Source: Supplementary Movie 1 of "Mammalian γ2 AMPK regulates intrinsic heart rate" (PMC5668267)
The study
The authors use human carriers, genetically altered mice, isolated sinoatrial cells and stem cell-derived pacemaker aggregates to test what AMPK, particularly its γ2 subunit, does in cardiac pacemaker cells.

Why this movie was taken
It belongs to the drug tests on induced sinoatrial bodies (iSABs), spontaneously contracting aggregates consisting largely of pacemaker cells, made from mouse pluripotent stem cells with the nodal inducer TBX3 and antibiotic selection. The drug is 0.5 mM AICAR, an AMP-mimetic that activates AMPK. The same iSAB is shown in three labelled panels: before treatment (upper left), after 48 h of treatment (upper right) and after washout (bottom centre). The images are greyscale, and no fluorescent marker is mentioned. Beating rates in beats per minute (bpm) are printed on the black areas. Scale bar 50 µm. The frame interval and washout duration are not given, and no clock is printed; whether playback is real time is not stated.

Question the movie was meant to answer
Does AICAR affect the spontaneous beating of an iSAB, and how does the same aggregate beat after the drug is washed out?

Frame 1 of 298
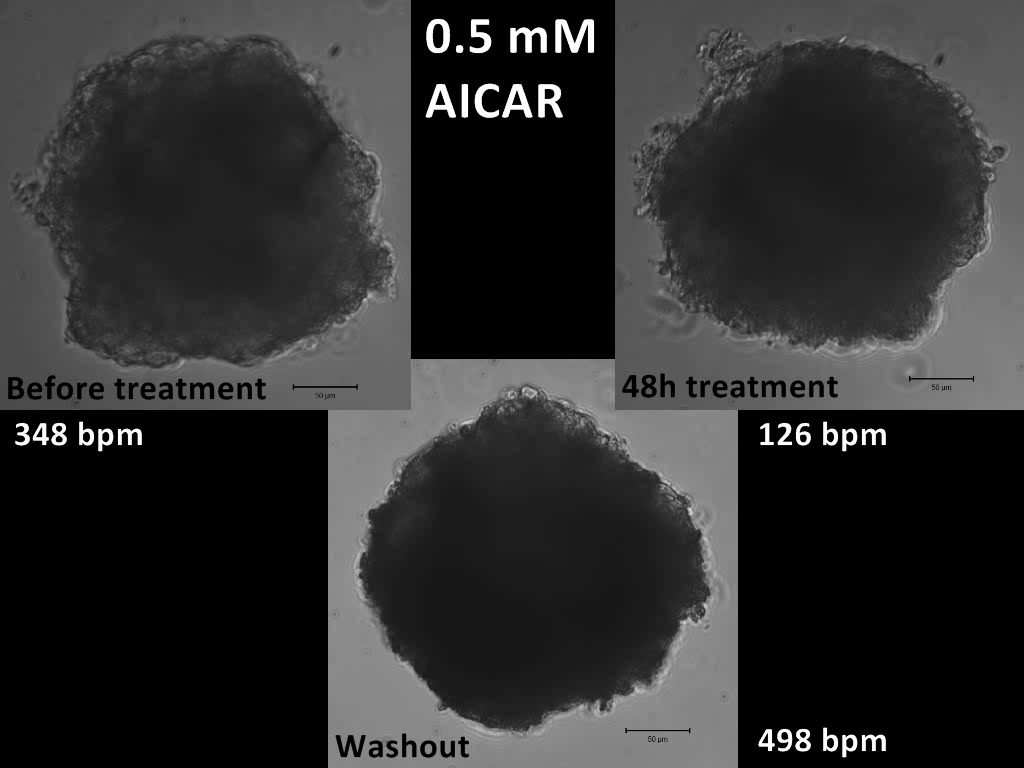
An iSAB is a small ball of mouse pacemaker-like cells, here roughly 250 µm across, that starts its own beat without nerves. In sinoatrial cells generally, the funny current through HCN channels, together with rhythmic calcium release from internal stores and the sodium–calcium exchanger it drives, carries the membrane to threshold. Calcium channels then fire the action potential, and the calcium that enters and is released makes the cell shorten. Gap junctions normally let neighbours fire together, so the aggregate can contract as a unit.

The experiment asks whether this clock answers to an energy sensor. Cells convert AICAR to ZMP, which mimics AMP and activates AMPK, simulating a low-energy signal; chronic activation could probably slow firing by reducing pacemaker currents or calcium cycling.

The aggregate remains a coherent mass in all three conditions, too thick for light to pass through its core, with individual cells resolved only at the rim and a few loosely attached clumps. It shows no gross disintegration after 48 h of drug, although morphology alone cannot establish viability. A single frame cannot show beating; the printed rates, 348 bpm before, 126 with AICAR and 498 after washout, predict reversible slowing with recovery beyond baseline, which rim movement should now test.

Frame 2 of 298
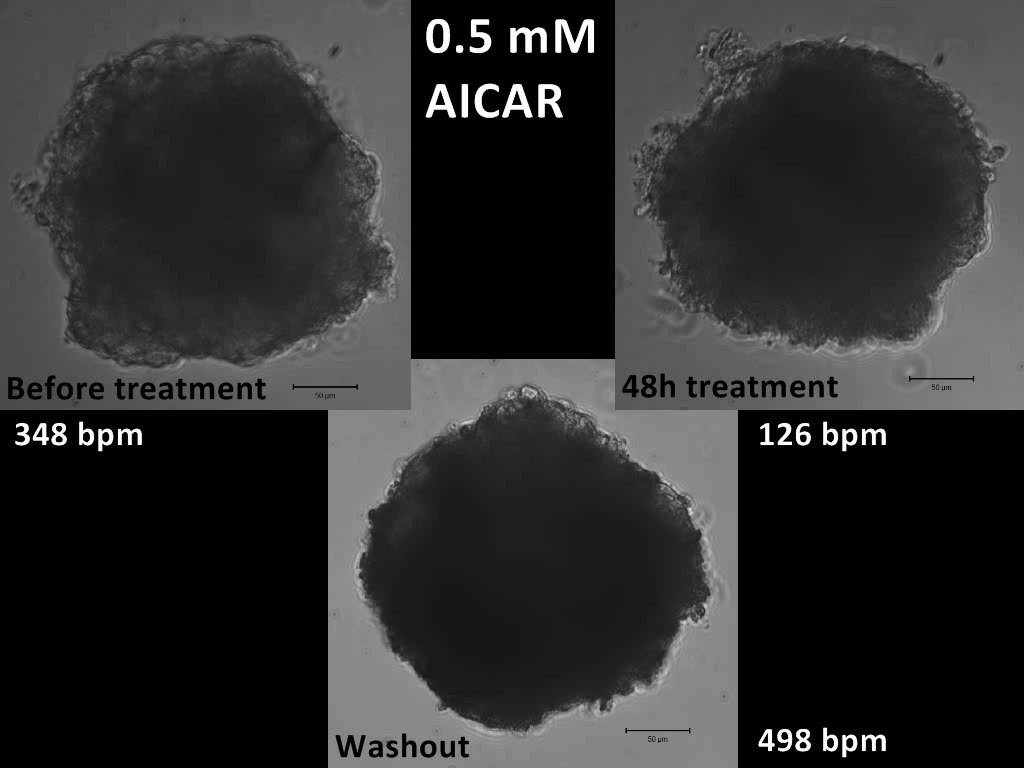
The iSAB shows no contraction over this one-frame step, but the stillness carries no physiological information: in all three recordings the second frame repeats the exposure of the first, so rim cells and loosely attached clumps could not have changed place. It is therefore not evidence of a quiet, slowly depolarising diastole in any condition. The printed rates correspond to cycles of about 170 ms before treatment, 480 ms in AICAR and 120 ms after washout, so a new exposure could catch any of the three aggregates in mid-contraction, mid-relaxation or at rest.

Each ball is caught at one unknown phase. Before treatment and in AICAR the rim cells look somewhat soft, whereas after washout the cells at the apex are crisp. Because a beating ball can carry its rim in and out of focus, those differences could be beat phase as much as anything the drug has done. This step neither supports nor weakens the predicted slowing.

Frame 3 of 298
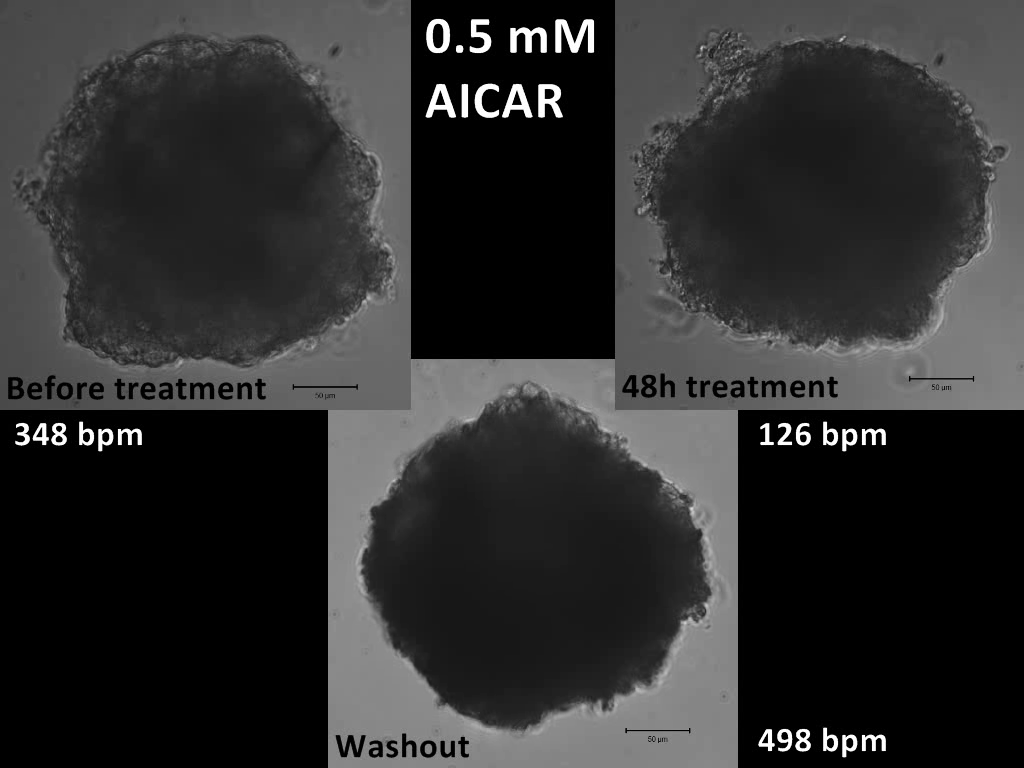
The iSAB moves in all three conditions, the first sign that it is mechanically active with and without the drug. Before treatment, the loose clump at one side shifts inward and along the rim by about 1.5 µm while the bulge on the opposite side shifts the other way, so the ball turns slightly as well as changing shape. The rim sharpens at the same time. This would fit a relaxing aggregate swinging back as easily as a contracting one tugging on its attached cells.

Under AICAR, the rim cells and clumps snap from soft to crisp in this single step, so the treated tissue is not silent; it has probably just finished a contraction and returned to rest. After washout, the apex cells do the opposite and lose their crisp outlines, probably tilted or pulled along the viewing axis by a beat.

The three recordings are not synchronised, so one step cannot measure rate. If these movements are beats, they should reverse and repeat, most often after washout and least often in AICAR.

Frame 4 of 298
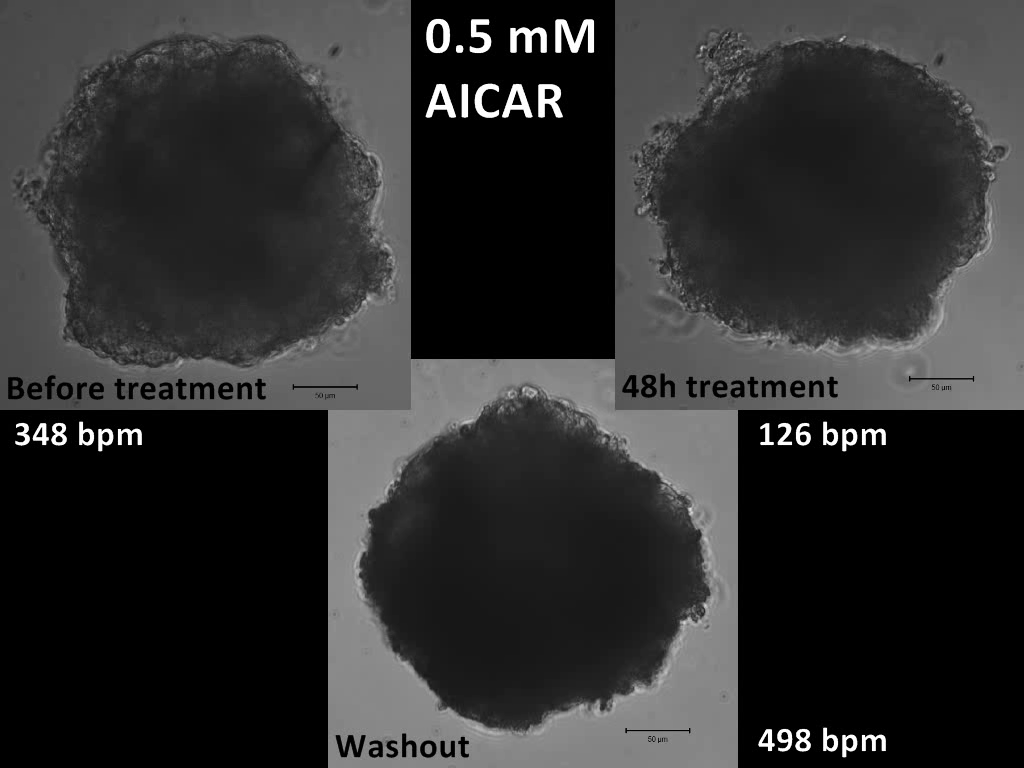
After washout, the iSAB reverses the movement of the previous step. The cells at the apex regain their crisp, bright outlines and the neighbouring shoulder sharpens again, while the overall outline barely changes. A quick out-and-back excursion supports a beat over slow focus drift, although a brief focus wobble is not excluded. Shortening inside the ball probably tilts these superficial cells out of the focal plane. They would then swing back as calcium is pumped into the stores and extruded by the sodium–calcium exchanger, letting the myofilaments release. Which frame is the contracted state remains a guess.

Before treatment, the loose clump creeps a little farther the same way and has not reversed, so it is not yet confirmed as part of a beat. Under AICAR, the rim and clumps settle very slightly further after their abrupt sharpening and then hold, as expected at the end of relaxation when the tissue enters diastole. One reversal after washout shows quick motion, but it cannot verify 498 bpm without repeats and a known frame interval.

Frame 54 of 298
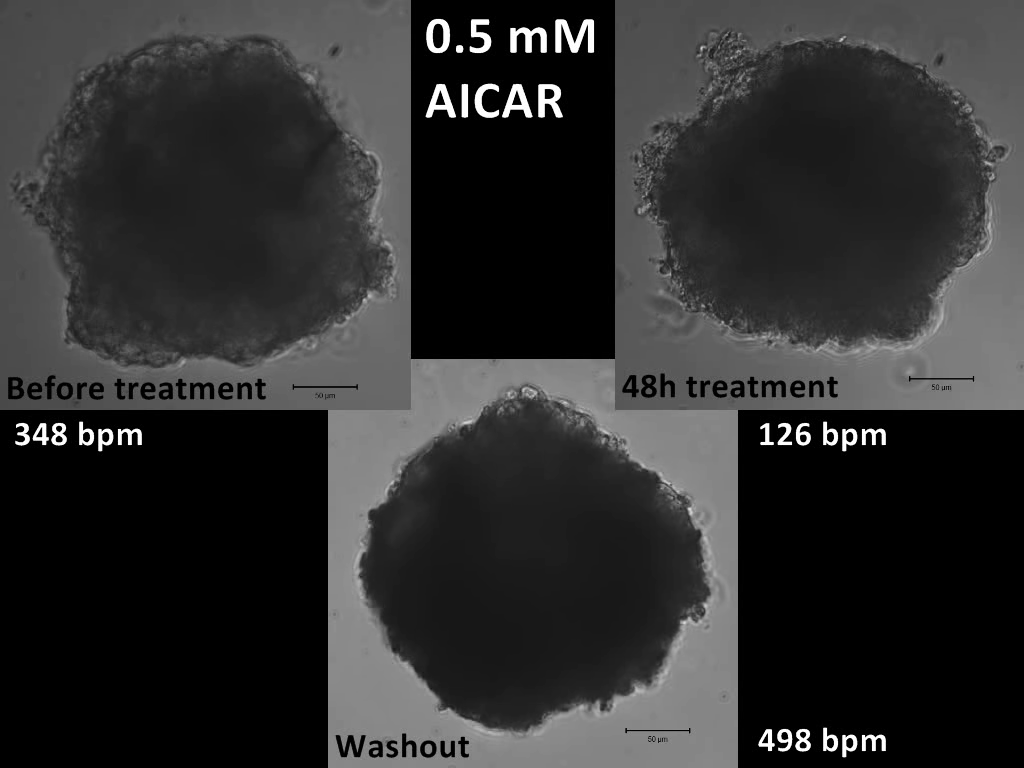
The iSAB now beats repeatedly in every condition, and the three rhythms separate. Under AICAR, it contracts three times since the last note (frames 13–15, 27–29 and 42), about 14 frames apart. Each time the whole rim softens and cells at one flank jump by up to about 3 µm, mostly recover within two or three frames, and then sit still. Brief twitches separated by long quiet intervals are what a slowed diastolic depolarisation would produce. At frame 54 the treated ball is between beats.

Before treatment, the loose clump and rim swing back and forth about ten times in the same span, and the clump now lies about 2 µm outward again, so its first inward shift was part of a reversible cycle. After washout, the apex cells blur and sharpen roughly fourteen times.

Three, ten and fourteen cycles match the ordering and roughly the ratio of the printed 126, 348 and 498 bpm, and would put playback near 30 frames per second. None of the three aggregates shows lasting compaction or cell shedding, so the visible changes are contractile rather than structural.

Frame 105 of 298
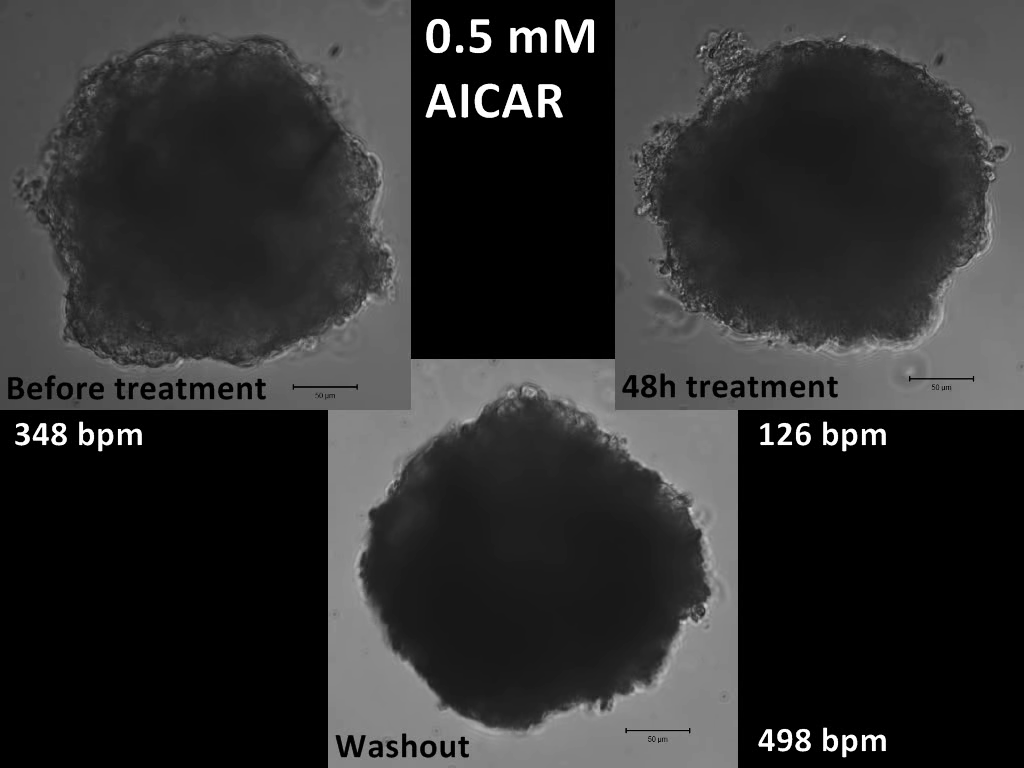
The iSAB keeps its three rhythms, with no lasting change in resting shape. Under AICAR, it contracts four times (from frames 55, 69, 82 and 96), each followed by a return to almost exactly the same rest position, and at frame 105 it is again in a quiet interval. Before treatment, the rim completes nine or ten cycles, and the loose clump is back inward. After washout, the apex and shoulder cells soften and sharpen about fifteen times around the same outline; calcium removal therefore probably keeps pace with this fast rhythm, since the tissue shows no progressive shortening.

The slowing is thus visible as fewer contractions, not only printed as a rate. AMPK is not its only possible cause. AICAR competes with adenosine for nucleoside transport and can raise extracellular adenosine in other tissues [PMC7226956], and adenosine slows sinoatrial firing through A1 receptors [PMC7063087]. Likewise, the printed overshoot after washout could reflect release from suppression or simply more time in culture.

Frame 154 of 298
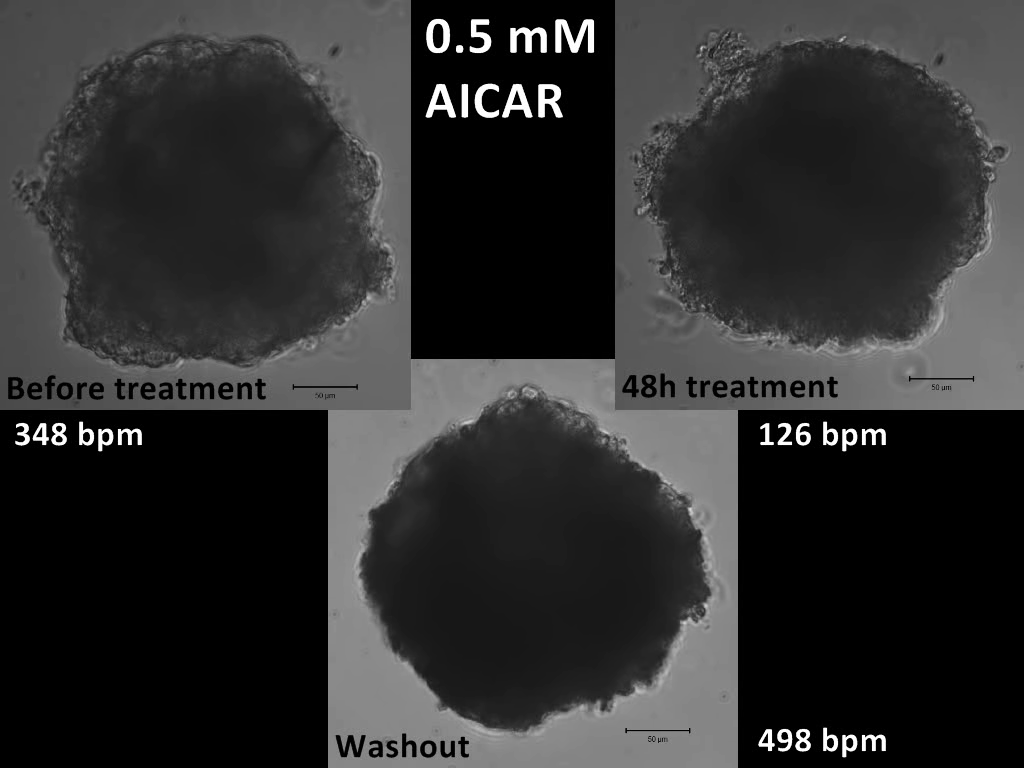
The iSAB goes on beating in all three conditions, so about fifty more frames of activity leave neither progressive shortening nor cell loss. Under AICAR, four contractions begin at frames 111, 124, 138 and 151. The last is caught almost complete: rim cells and clumps soften at 151–153 and are crisp again at 154. Cells all around the rim move in the same exposure, as expected if one contraction spreads quickly through gap-junction-coupled cells and the drug has not broken that coupling. It cannot show that each region fires, because a few strongly contracting cells could rock the whole ball passively.

After washout, the cells at the apex and both shoulders likewise sharpen together around an unchanged outline. Before treatment, the loose clump swings out at 153 and partly back at 154, one of about ten cycles.

If playback is near real time, this interval is less than two seconds. Its stability therefore says little about longer-term rhythm or energy reserve.

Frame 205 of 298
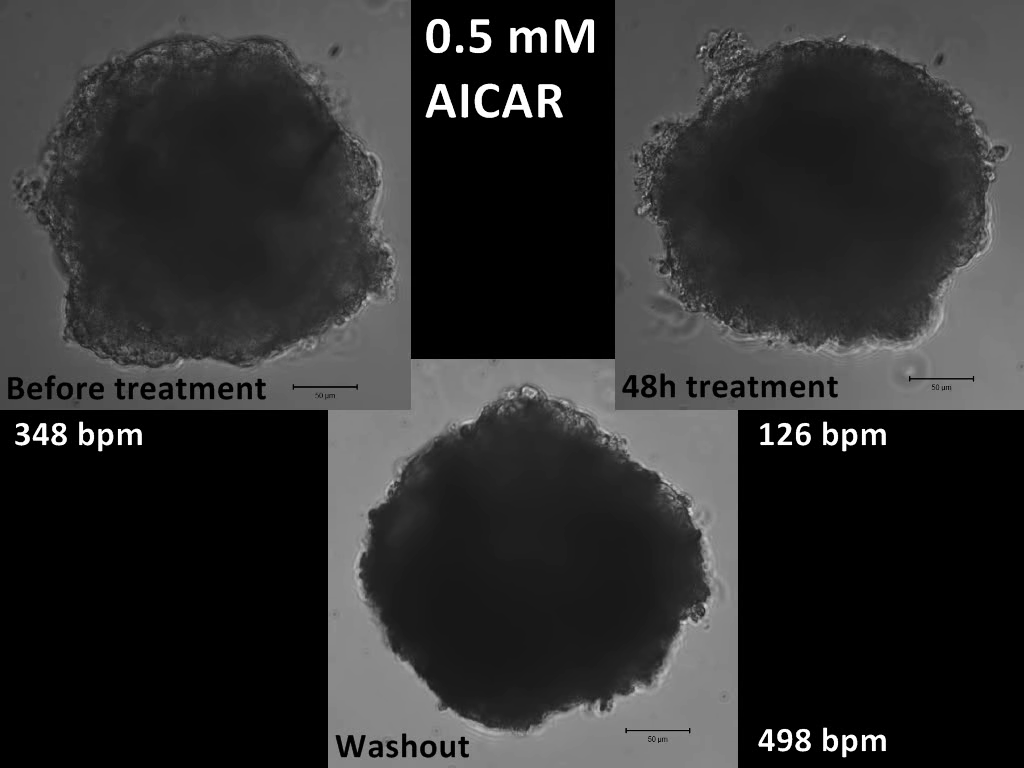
The iSAB holds the same working state in all three conditions, with no sign of rundown, lasting shortening or cell shedding. Under AICAR, it contracts at about frames 166, 180 and 193, still some 14 frames apart, and sits in diastole at frame 205. The drug-treated clock is slow but steady, without skipped beats or clusters, as expected if each cell takes longer to reach threshold rather than if beats were intermittently blocked.

After washout, the apex and right shoulder cells are crisp, soften and become crisp again within about three frames, around an outline that matches the one fifty frames ago. Cells therefore still relax between beats, but with so few exposures per cycle no single beat shows how fast it shortens or relaxes, and so how calcium release and removal are balanced. Before treatment, the loose clump and rim make about ten small reversible excursions.

Because the visible rim differs between recordings, probably through orientation or changes in culture, the size of edge movement is a poor measure of contractile strength across conditions.

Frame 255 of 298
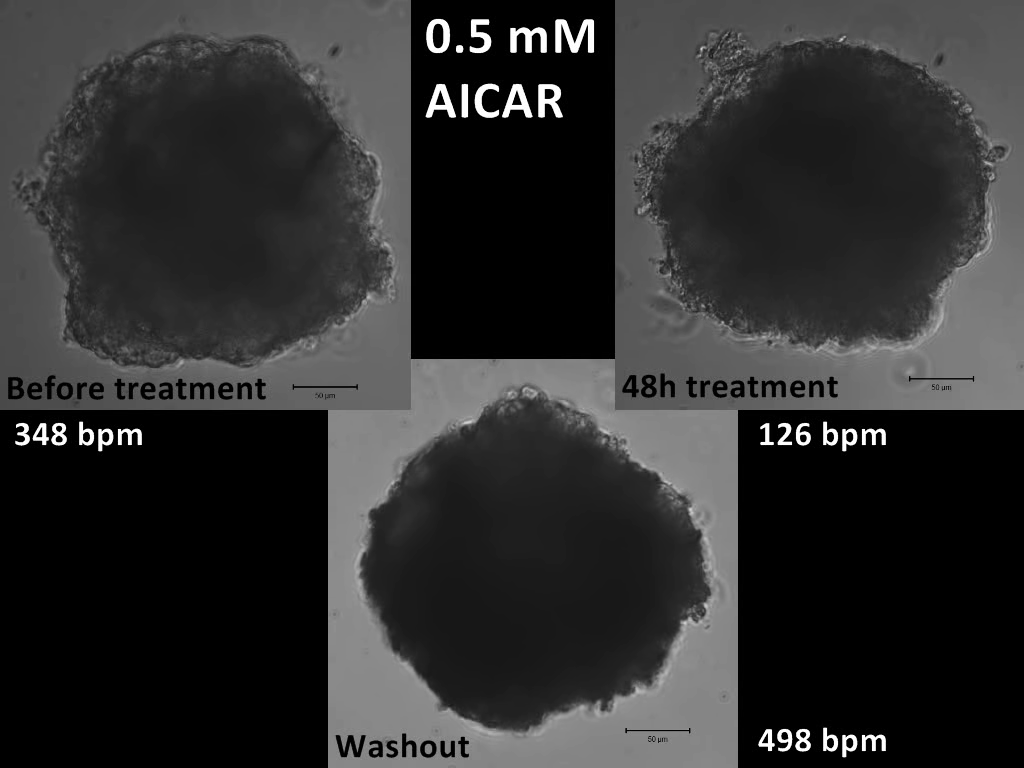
The iSAB keeps the same working state before, during and after AICAR, with no rundown, lasting shortening or cell loss. Under AICAR, it contracts four more times (from frames 208, 222, 235 and 249). The last beat ends as the rim sharpens between frames 251 and 252, and the remaining frames show only a slow final settling into diastole. After washout, the apex and shoulder cells stay half-soft through three neighbouring frames and sharpen in the fourth. This does not require beat-to-beat variation: a beat only about three and a half frames long is sampled at a different phase each time, and one of the three frames is a repeated exposure. Before treatment, the loose clump and rim have no new resting position.

Forty-eight hours is long enough for AMPK to alter channel or calcium-handling protein levels as well as their phosphorylation. In isolated mouse sinoatrial cells, four hours of AICAR already lowers the funny current, attributed to HCN4 phosphorylation and loss from the membrane [PMC12880560]. The faster rate after washout suggests any such suppression is reversible, but these frames cannot distinguish those mechanisms.

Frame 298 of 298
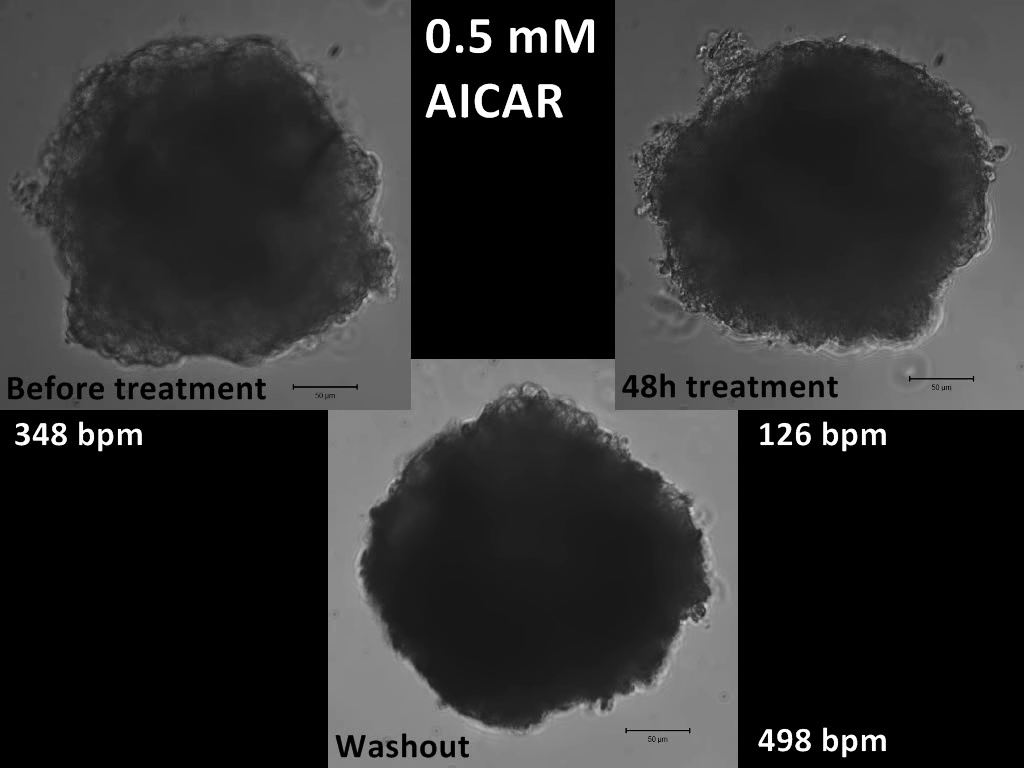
The iSAB ends the movie still beating in all three conditions. Under AICAR, its last three contractions begin at frames 264, 277 and 291, and by frame 298 it is back at rest. That makes 22 contractions in the whole recording, against about 58 before treatment and roughly 86 after washout. Its late twitches soften and shift the rim about as much as early ones, so the treated tissue is slowed, not fading.

Before treatment, the rim is soft and the loose clump lies about 1 µm farther out, within its usual range, although the cycle has shortened from about 5.3 frames at the start to 5.0 now. After washout, the apex and left shoulder cells are slightly soft around an unchanged outline.

The counts support reversible slowing, as expected if AMPK activation restrains pacemaker currents or calcium cycling to spare ATP. One aggregate and a non-selective activator cannot identify AMPK, still less γ2, as the cause.

